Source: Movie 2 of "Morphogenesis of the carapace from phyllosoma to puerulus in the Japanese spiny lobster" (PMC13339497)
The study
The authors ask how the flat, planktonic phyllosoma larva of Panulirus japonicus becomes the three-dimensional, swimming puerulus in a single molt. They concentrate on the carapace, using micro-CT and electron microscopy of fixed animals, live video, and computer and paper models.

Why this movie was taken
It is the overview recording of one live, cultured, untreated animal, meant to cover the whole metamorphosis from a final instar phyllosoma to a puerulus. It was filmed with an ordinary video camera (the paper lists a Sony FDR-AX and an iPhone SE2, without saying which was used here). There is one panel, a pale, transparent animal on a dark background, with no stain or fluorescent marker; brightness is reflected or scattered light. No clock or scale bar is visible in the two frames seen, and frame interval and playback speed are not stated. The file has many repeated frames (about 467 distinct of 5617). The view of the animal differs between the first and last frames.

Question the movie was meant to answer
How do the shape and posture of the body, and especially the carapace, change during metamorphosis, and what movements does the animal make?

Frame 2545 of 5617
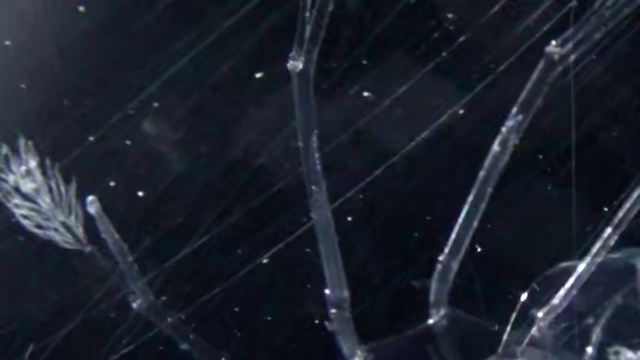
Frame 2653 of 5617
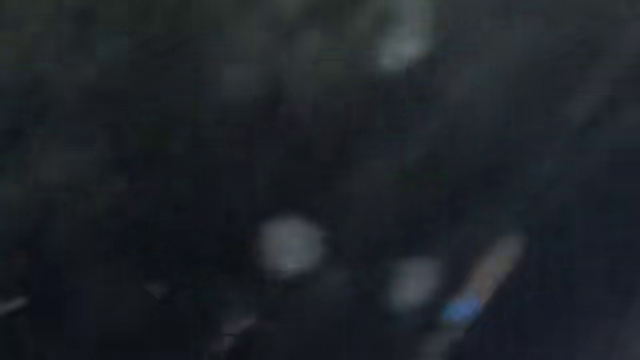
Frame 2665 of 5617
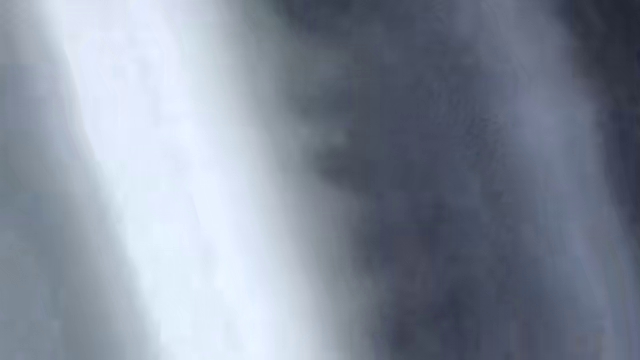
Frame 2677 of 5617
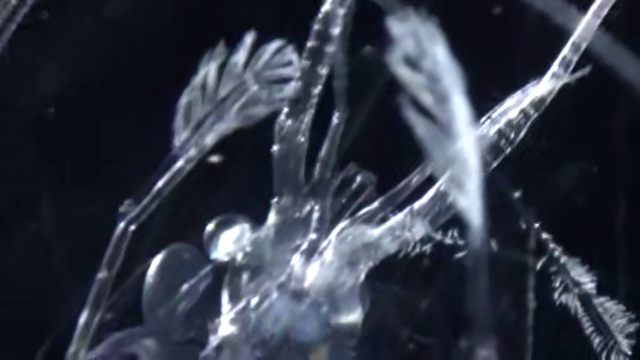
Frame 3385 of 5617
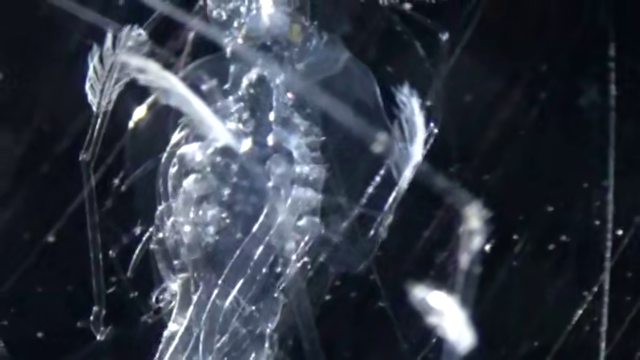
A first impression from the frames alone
A new leg appears caught in transit inside its old sleeve. Seen: a curved, jointed, better-filled tube with double walls leaves the trunk and ends in a taper with rows of bright points. A wider, faint and apparently empty tube continues beyond it. Inference: the inner tube is the puerulus leg, with its tip already drawn back near the limb base while the distal larval sleeve is vacant. This is more direct evidence for legs sliding out than the trailing bundle at 3385. It occurs before the abdomen emerges at 3471 to 3551, so leg withdrawal begins while the animal is still fully enclosed. The new leg may also have been built much shorter than the old one, which would not require sliding.

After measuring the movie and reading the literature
A new lobster leg inside its old skin
In one moulting spiny lobster larva, a new leg ends part-way along its transparent old leg skin, and what looks like the same skin is empty later in the film, as expected for a leg being pulled out during a moult.

Three tests would settle this fully, and none is available. The leg cannot be followed without a break, no earlier view shows its old skin filled to the tip, and there is only one animal. What follows is therefore a well-seen snapshot with an ordinary reading.

When a spiny lobster larva becomes a puerulus, each long thin leg must come out of its old skin while the flat body narrows. At frames 3041 to 3081 one bright, segmented leg runs out from the narrowed trunk, passes the junction of its old skin with the thin rim of the larval thorax, and ends in a tapered tip with a row of bright points. A faint double-walled tube continues in line beyond it. Brightness falls past the tip in 3 of 3 measured frames: 89 to 34, 76 to 30 and 70 to 24. A streak crosses the tip in two of them; 3051 is clean. The tubes stay coaxial in four frames, so crossing limbs are unlikely. One further leg has a similar pointed inner tip, judged by eye.

Sliding is inferred. The tip reads slightly nearer the base by 3081, from hand-read positions under a moving camera. What appears to be the same sleeve looks vacant at 3471 and shows no step there. At 3531 it looks vacant, but the profile does step down (44-52, then 22-31) with its axis partly on a wall, so that measurement is inconclusive. Against sliding as the whole story, a posterior sleeve already has low signal at 1841 to 1881. A new leg built shorter may contribute.

By eye, leg tips are free near the trunk at 3241 to 3281 while the abdominal end is in place at 3241 to 3251; the abdomen is clear by 3471 to 3511. Movie 4 agrees but may be the same animal. That the animal is 'fully enclosed' at 3048 is not shown.

The source paper describes carapace detachment and contraction and abdominal pumping. I found no leg description in the parts read; I did not open Fig 4 (simulations) or its reference 14. Pulling limbs from old cuticle is general crustacean biology, and shrimp tail tissue contracts inside its cuticle before moulting (PMC11883442). I judge this an ordinary moulting step, seen unusually clearly. Whether narrowing of the thorax draws the leg inward is untested; fixed-camera films of several animals or micro-CT just before the moult would decide.

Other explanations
1. The new leg was simply made shorter, with no sliding (about 15% as the whole explanation, likely as a contributor). For: low sleeve signal already at 1841-1881. Against: the sleeve base occupied at 3041-3081 looks vacant at 3471, though the sleeve was not tracked without a break and 3531 is inconclusive.
2. Two overlapping limbs (about 3%). Against: tubes coaxial in four frames. A separate bright streak does cross the tip.
3. Focus or lighting (about 3%). Against: both sleeve walls are sharp beyond the tip at 3051.
4. Shrinkage in a failing or injured animal (about 5%, can coexist with the others). The animal is handled with pipette and forceps much later; no instrument is in the field at 3041-3081. One animal cannot exclude it.

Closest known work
Nearest opened: PMC13339497 (source): same movie; carapace detachment and contraction and abdominal withdrawal; no leg description found in the parts read. Left as new: only a visible instance of the leg step and its apparent order, in one animal.
PMC11883442 (passages opened): shrimp tail tissue contracts inside old cuticle before moult; tail, not leg; live imaging.
PMC4550925 (passages opened): Sagmariasus verreauxi transition staged by gut retraction over days; no leg withdrawal in the passages read.
PMC13070322 (passages opened): general account of apolysis then exuviation in decapods; fossil prawn.
Established knowledge, not tested here: crustaceans pull limbs from the old cuticle at each moult.

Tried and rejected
Full-sleeve control at 1841-1881: failed, signal already low and uneven. Empty-sleeve profile at 3531: inconclusive, 44-52 near the base then 22-31, axis partly on a wall. Withdrawal speed: rejected, moving camera, four sampled frames, streak at the tip, no known playback rate. Movie 4 as an independent replicate: rejected, may be the same animal. Searches found no open paper on this step in phyllosoma legs.

